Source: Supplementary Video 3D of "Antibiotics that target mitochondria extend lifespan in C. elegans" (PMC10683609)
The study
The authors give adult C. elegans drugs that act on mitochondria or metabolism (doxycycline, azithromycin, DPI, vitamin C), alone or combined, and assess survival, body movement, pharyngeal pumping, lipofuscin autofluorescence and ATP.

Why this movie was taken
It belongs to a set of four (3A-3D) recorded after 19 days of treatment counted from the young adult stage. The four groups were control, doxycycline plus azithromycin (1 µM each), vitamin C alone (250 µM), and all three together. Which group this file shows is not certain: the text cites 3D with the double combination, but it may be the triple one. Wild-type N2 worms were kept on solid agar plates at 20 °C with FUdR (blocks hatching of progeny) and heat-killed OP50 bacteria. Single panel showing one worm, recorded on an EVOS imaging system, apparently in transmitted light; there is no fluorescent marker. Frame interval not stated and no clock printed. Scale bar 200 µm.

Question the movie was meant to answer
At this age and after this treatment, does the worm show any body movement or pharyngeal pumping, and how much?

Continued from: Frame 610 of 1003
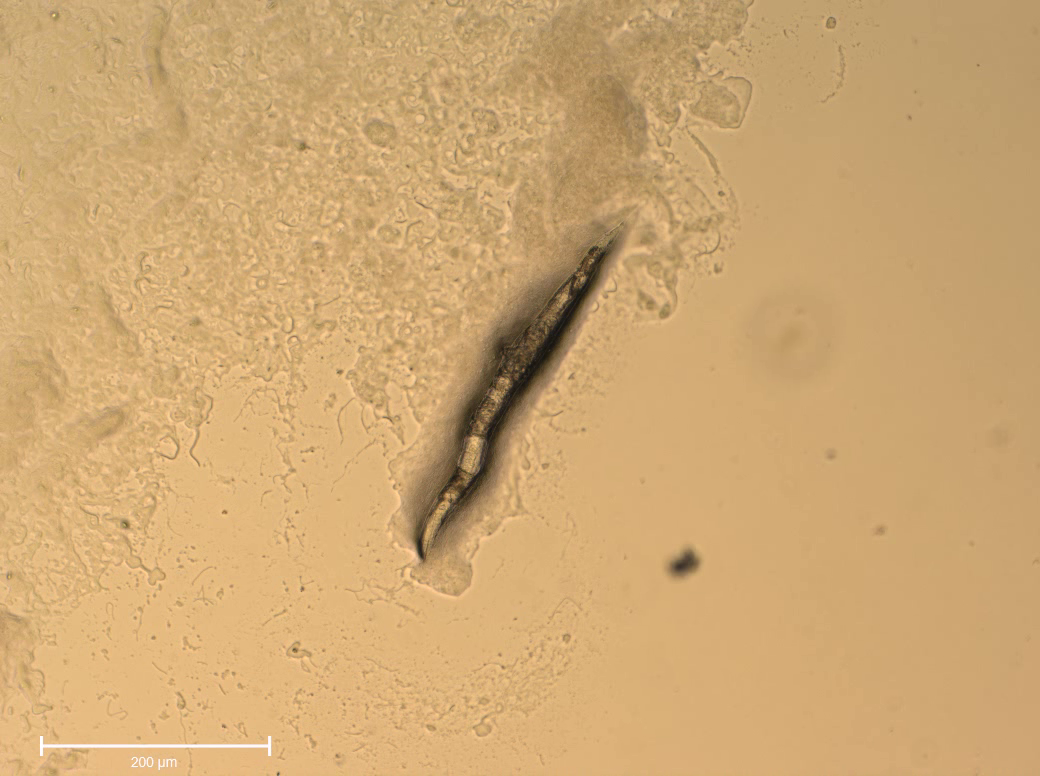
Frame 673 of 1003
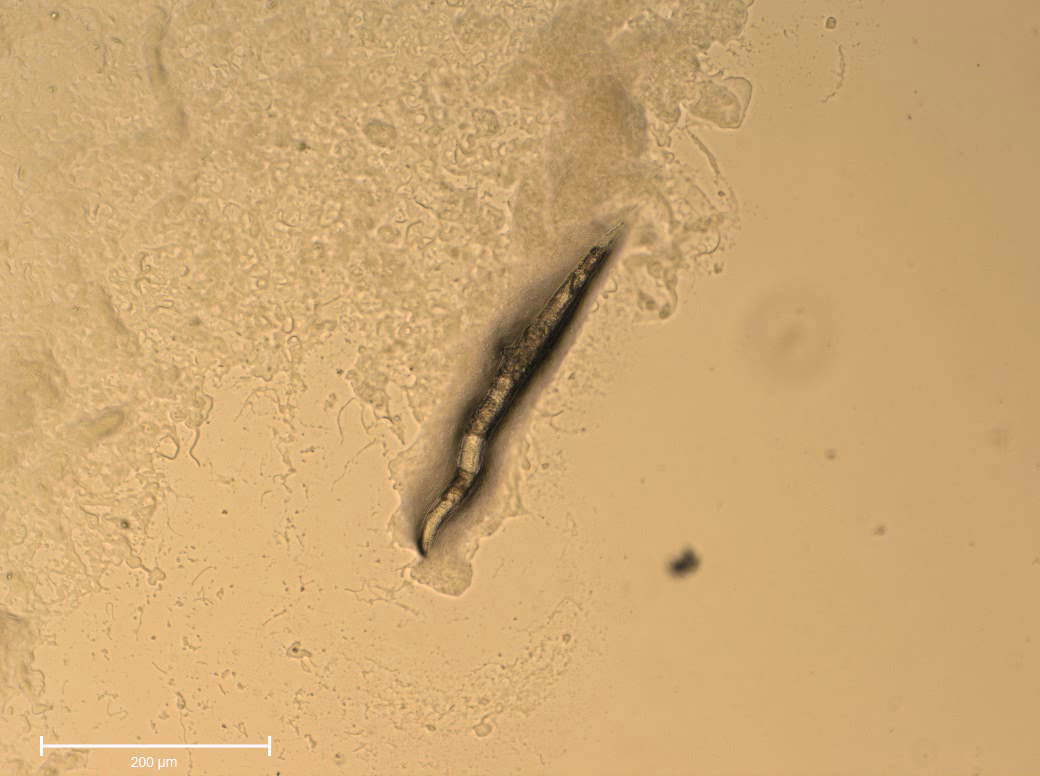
The worm carries its opposite-side curl further and then holds it, so motor drive to the other set of head muscles can also be sustained. By about the middle of the interval the pharynx bows into a deeper arc, about 4 µm at its middle, and the tip retreats roughly 3 µm; little changes afterwards. Lengthwise muscle on the concave side has probably shortened and is keeping its tension, though internal pressure and the cuticle would also shape the held posture.

The neck meets the large clear gut compartment at a sharper angle again, bending opposite to the pharynx. The two opposed bends form together, as the hook and counter-bend earlier opened together, which adds some support for mechanical coupling. Paired dorsal and ventral contraction could give the same S-shape, however.

The middle of the trunk remains still, so the worm gains no thrust, and the gut contents near the tail begin to slip back. The compartment turns and narrows slightly with the neck. During the hold the grinder makes no visible stroke.

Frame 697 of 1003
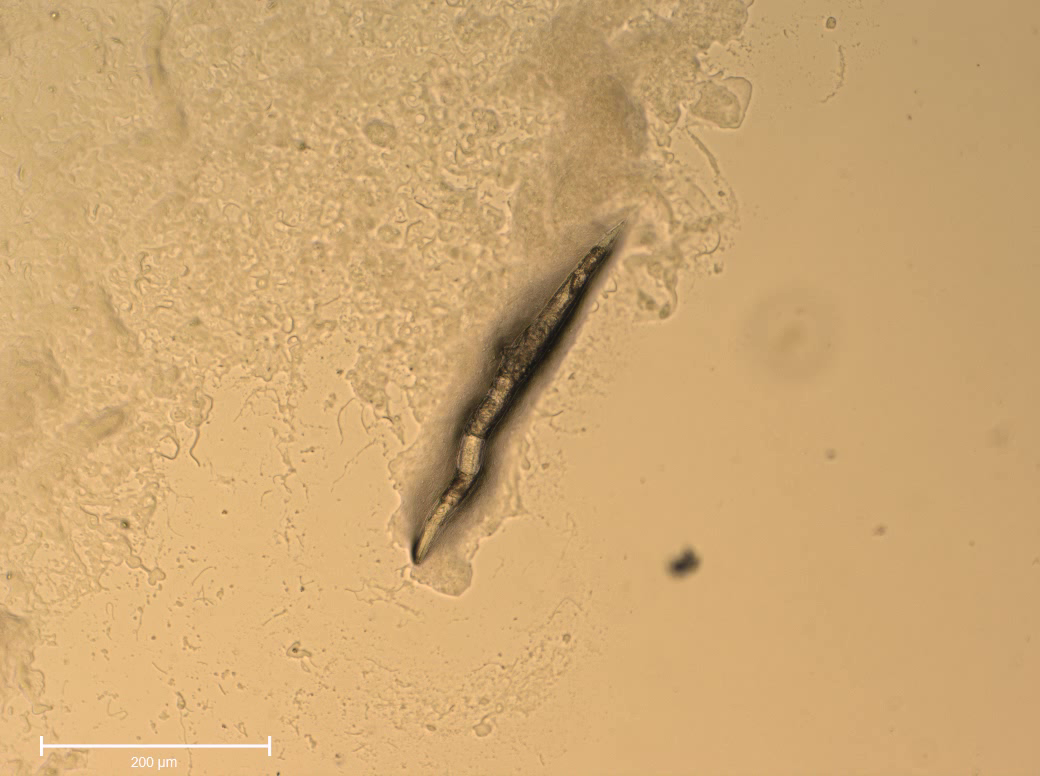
The worm releases its curl again, the third time a slow build-up and hold has ended in straightening. The clear rod loses most of its arc in the first half of the interval, then changes less and less, as the tip moves about 10 µm outward and to the side across the food. The gain in reach suggests that lengthwise muscle on the concave side relaxed and let internal pressure and the elastic cuticle extend the end. A fast start that tapers off fits such recoil, though active pull from the opposite side could look similar.

The neck remains sharply angled at the large clear compartment while the rod straightens. The two bends can therefore come apart, which weakens my earlier argument that they are simply coupled mechanically; the neck may have its own muscle tone or resting shape.

The trunk and far end stay still, so no wave or thrust results. The compartment shifts only slightly with the neck, and no pumping stroke is recognisable.

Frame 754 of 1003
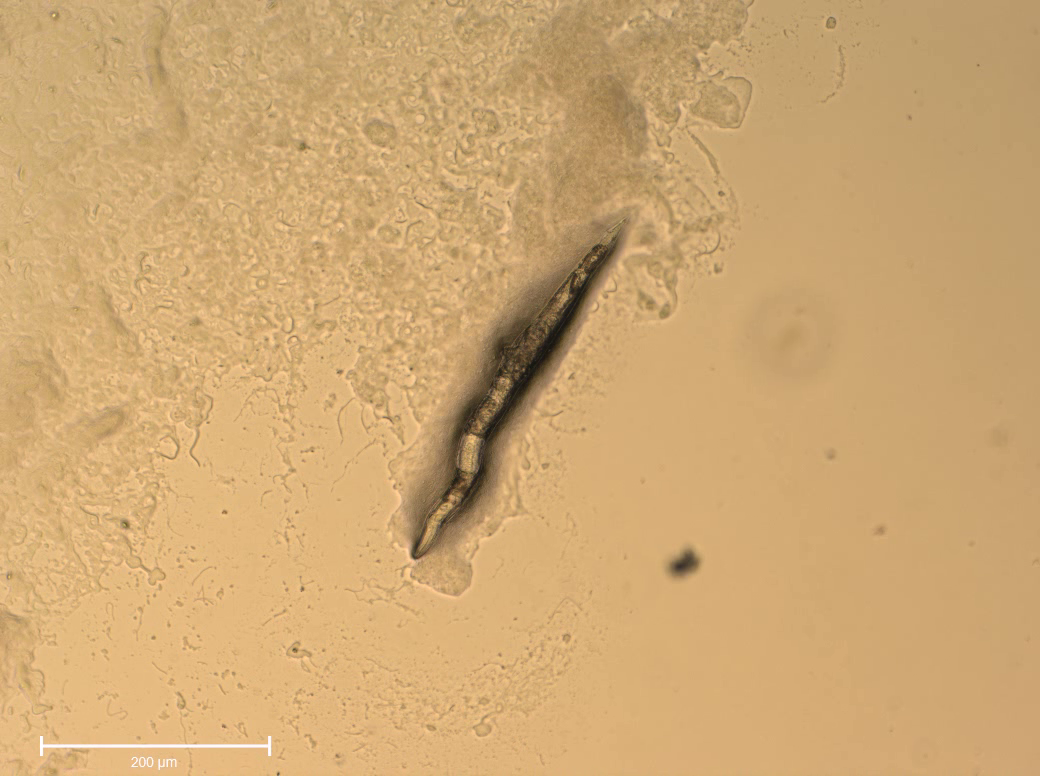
The worm extends its head slightly further, then draws it back gradually and swings it to the other side at the end. The reach peaks in the first third of the interval and then falls by about 5 µm at a fairly even pace, uncovering a little of the food patch. This is graded shortening, like the earlier withdrawals, not a sudden pull. While it retreats, the pharynx bows again in the direction of the last curl; in roughly the last ten frames that bow mostly opens and the tip swings about 3 µm toward the bulge side.

Lengthwise muscle on both sides probably takes part: a steady pull shortens the head and neck while the balance between dorsal and ventral muscle shifts from one side to the other. The late swing could also be relaxation of the side that had been bent. In C. elegans such a pull resembles a weak head withdrawal.

The large clear gut compartment changes outline only slightly, and the middle of the trunk stays still. Gut contents near the tail slip a further 1-2 µm back toward it. The grinder moves with the pharynx, without a recognisable stroke.

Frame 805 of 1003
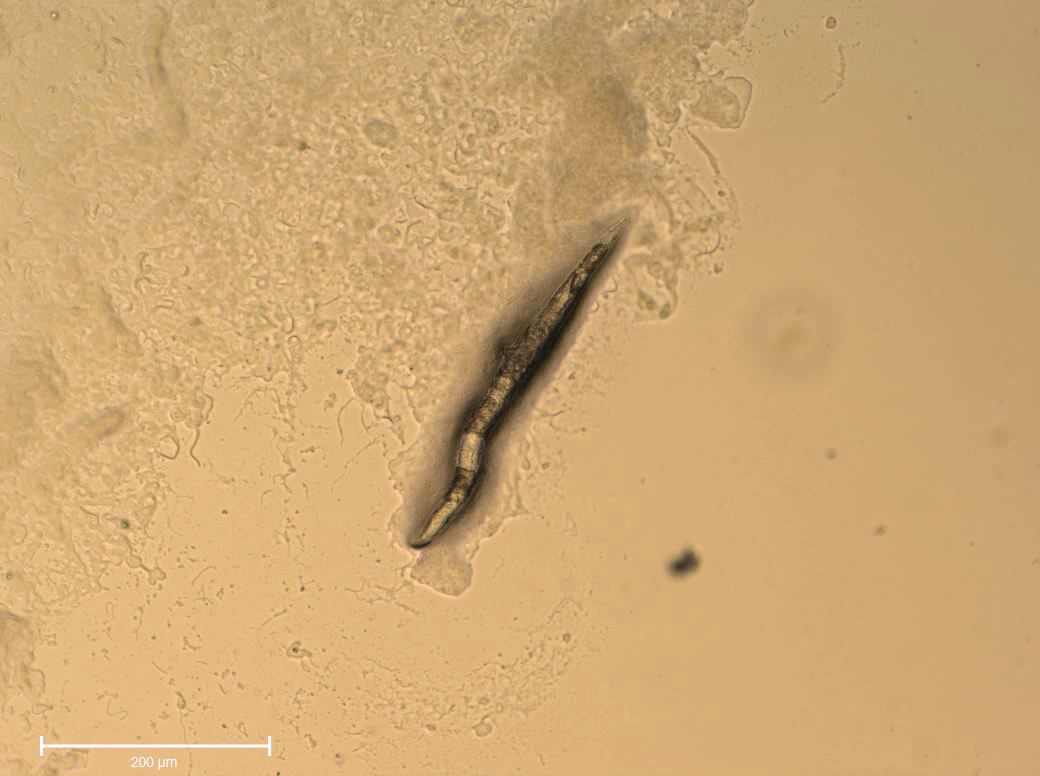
The worm continues the withdrawal begun in the last interval and turns its head further to the bulge side, so shortening and bending now go together. The tip retreats roughly another 8 µm, about two-thirds of it by mid-interval and the rest more slowly, uncovering more of the food patch. It also swings about 5 µm sideways, nearly all in the first half. Lengthwise muscle on both sides has probably shortened together, more strongly on the side of the turn.

The neck takes up much of this shortening by bowing the opposite way between the large clear gut compartment and the pharynx; the terminal bulb moves about 2 µm back and 2 µm sideways. The pharynx loses its waviness and lies straighter, while the extreme tip hooks to one side, perhaps because muscle there contracts unevenly or the tip drags on the food.

The compartment's border with the neck looks sharper, which tilt or compression could explain; the grinder shows no separate stroke. The trunk and tail remain nearly still, so even this strong pull produces no locomotion.

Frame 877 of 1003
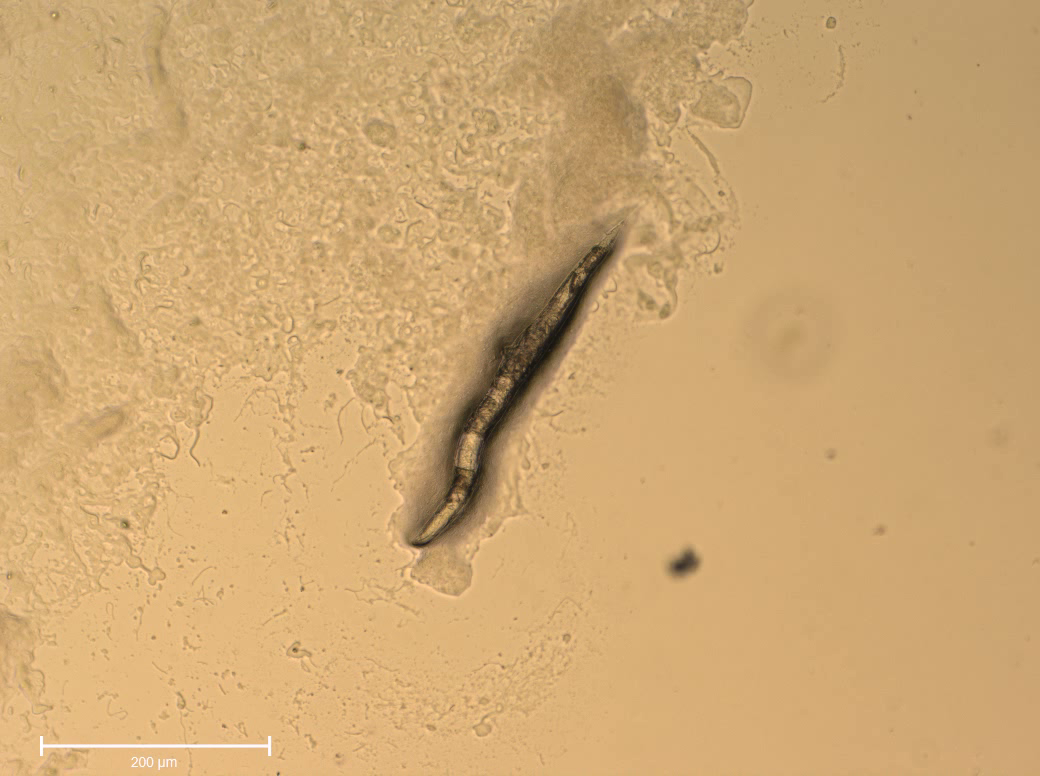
The worm keeps its head shortened throughout this interval, so the contraction that pulled it back is still being held, or the head has not yet recoiled. The tip creeps only about 2 µm further toward the trunk, and its small hook softens as the pharynx comes to look fuller and straighter. The large clear gut compartment leans slightly to one side where it meets the neck, which bows a little further.

Lengthwise muscle probably remains under low, steady tension while its balance shifts slightly between sides. Slow passive settling in the surface film could do the same, since no quick release occurs here to reveal stored tension. Long holds with little change mean that brief views could mistake this animal for a motionless one.

The grinder is followed easily in this still posture and makes no visible stroke, so the fuller look of the pharynx more probably reflects a small roll or focus change than pumping. The middle of the trunk stays still, while the hindmost gut contents slip about 2-3 µm toward the head, perhaps by local contraction near the tail, with tilt as an alternative.

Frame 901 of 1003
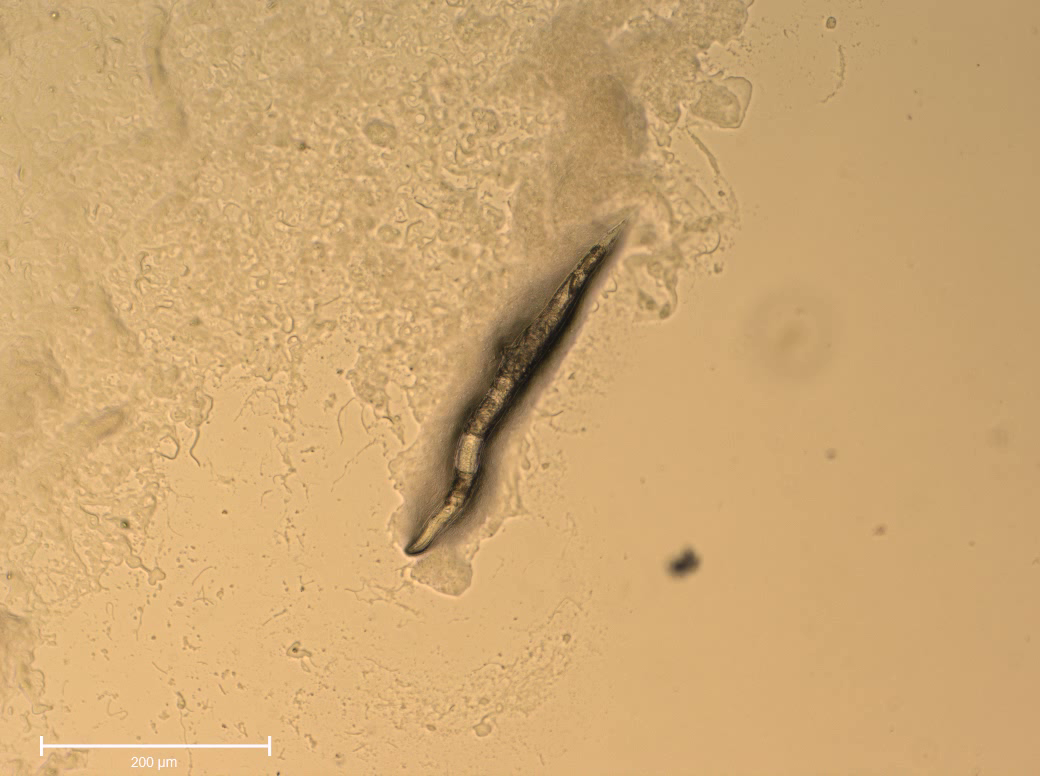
The worm now lets go of its long contraction, and the head extends again. After little change in the first third of the interval, the tip reaches roughly 8 µm back over the food, moving most around the middle and tapering off. This release favours stored muscle tension over the passive settling I allowed for last time: lengthwise muscle probably relaxed on both sides, and internal pressure with the elastic cuticle pushed the head out. Active straightening by opposing muscle remains possible. The sideways turn toward the bulge side remains, so the release is of length more than of direction.

The neck loses some of its bow, and the large clear gut compartment moves a few micrometres toward the tip with its front edge leading. Gut contents near the tail slip about 1 µm the same way, while the trunk between them hardly moves. Pressure may act along the body, though tilt could contribute and the hindmost contents had already begun to shift during the hold. No bend travels and the worm gains no ground. The pharynx looks slimmer as it extends, and its grinder shows no brief stroke.

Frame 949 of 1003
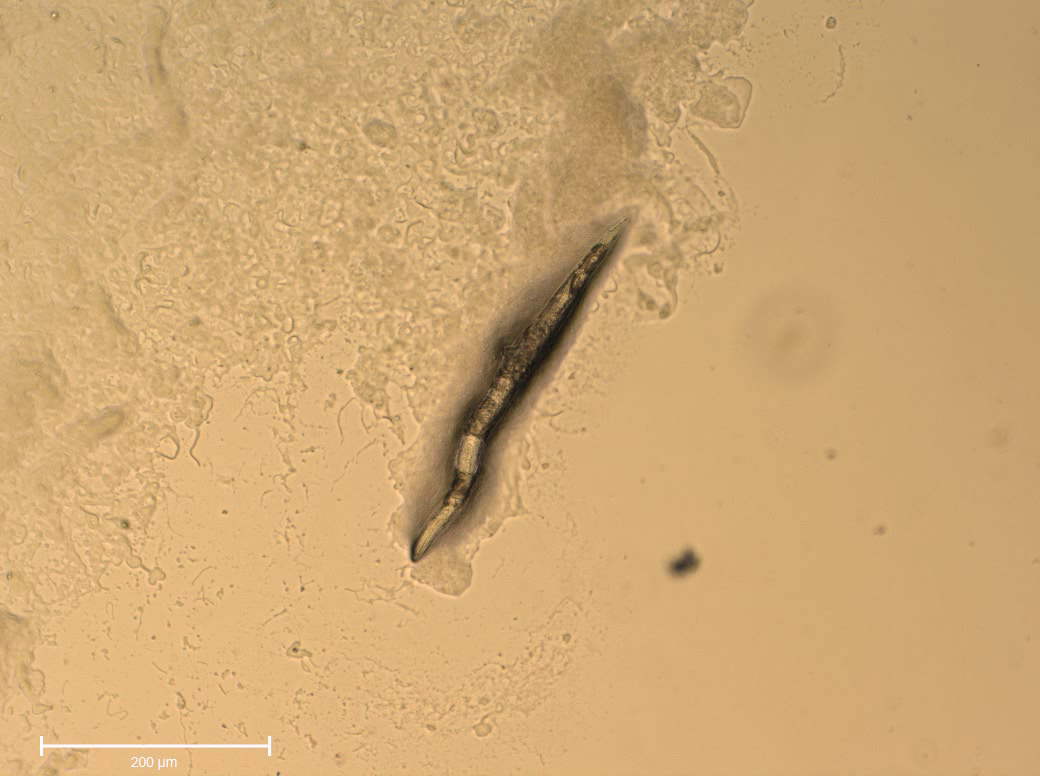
The worm finishes its long release in stages and then swings its head across, so relaxation of length and change of side come separately. The small hook at the tip opens during the first half while the reach barely changes. In the second half the tip advances to about 5 µm further out, swings about 6 µm away from the bulge side toward the line of the trunk, and has already begun to draw back by the end. The pharynx goes from slightly curved one way, through straight, to slightly curved the other.

Residual tension on the bulge side probably faded first, and the lengthwise muscle behind then slackened. The late swing carries the curve past straight, which favours some active contraction on the opposite side over recoil alone.

The neck keeps its bow and the large clear gut compartment hardly moves. Gut contents near the tail slip 1-2 µm back toward it, undoing the recent shift, while the middle of the trunk stays still. No body wave appears, and the grinder makes no recognisable stroke.

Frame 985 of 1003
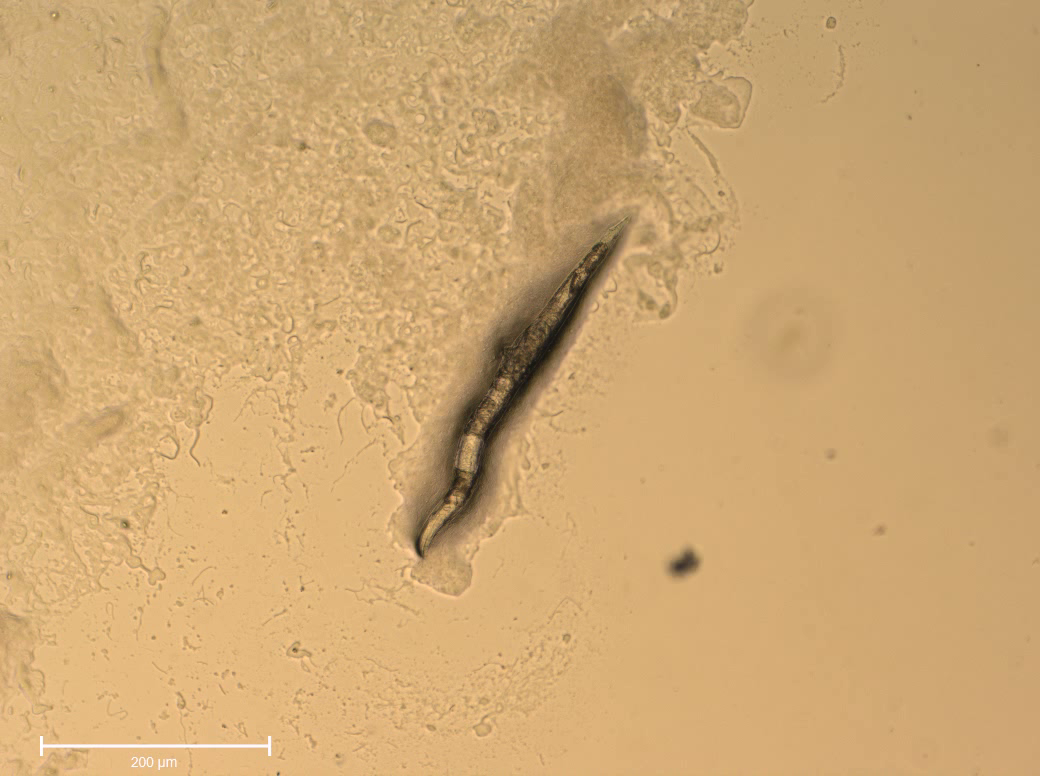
The worm draws its head back and curls it away from the bulge side, so late in the recording the head can still be re-excited, and on the side opposite the early hooks. The tip retreats steadily from the start and slows toward the end, moving about 7 µm, mostly back and partly sideways. That cancels the preceding extension. The pharynx deepens from a slight curve into a clear arc, close to 4 µm at its middle, in the same direction as the curl held around frame 673. Lengthwise muscle on the concave side has probably shortened under graded motor drive; if muscle on the other side were simply losing tension, the head would be less likely to retreat.

The neck stays bowed the other way, while the large clear gut compartment stays nearly in place. The middle of the trunk remains still, and gut contents near the tail slip about 1 µm further back. Alternation between sides shows that dorsal and ventral head muscle both remain usable, without propulsion, but says nothing of how strong the trunk muscle is. The pharynx bends as one piece, and the grinder shows no recognisable stroke.

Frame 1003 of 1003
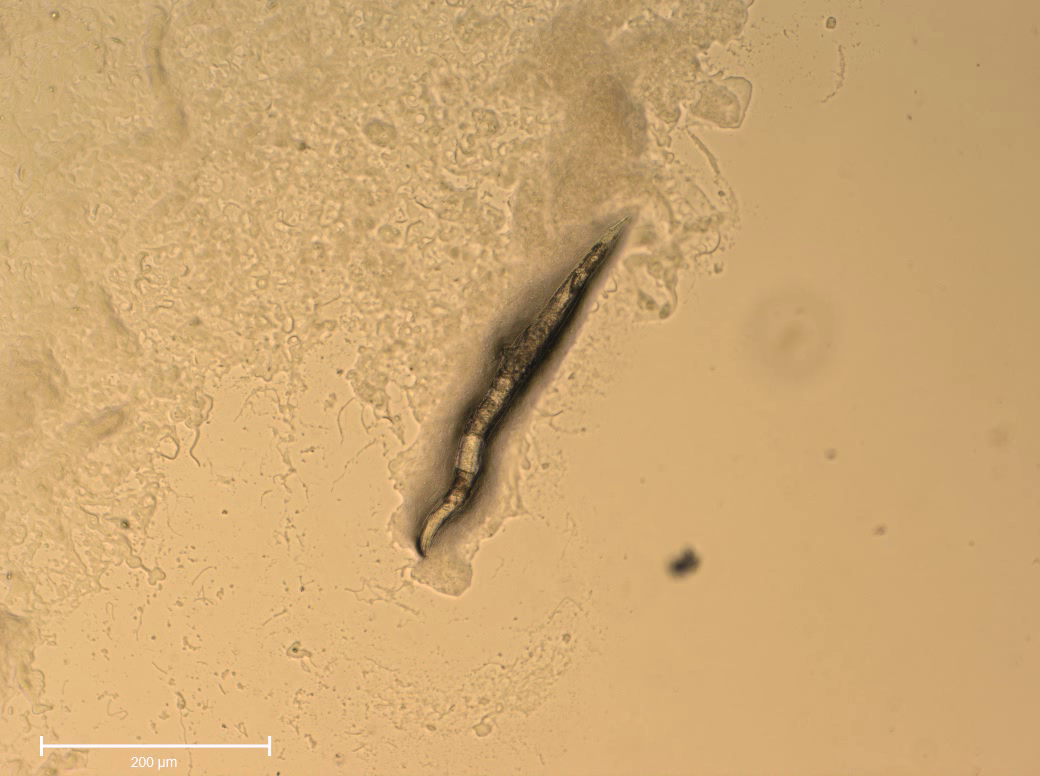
The worm ends the recording holding the curl it had just formed, so the contraction has given way to sustained tension. The pharynx bows slightly more just behind the tip, by a micrometre or two at most, while the tip, neck and large clear gut compartment stay nearly in place. Lengthwise muscle on the concave side probably keeps a low, steady drive. The recording stops before any release, so passive holding by the cuticle or surface film is also possible here.

Over the whole movie, the answer to the movement question is local but repeated activity: the head bends to both sides, withdraws, holds and extends several times, while the trunk never sends a bend along the body. That shows excitable, contractile muscle on both sides of the head, but cannot separate trunk weakness from rest, or attribute either to treatment. For pumping, the grinder can be followed, and I find no brief stroke of it, most securely while the head is held still. The pharynx was therefore probably not pumping regularly in those stretches; strokes that are very small, or shorter than the time between frames, could still be missed.

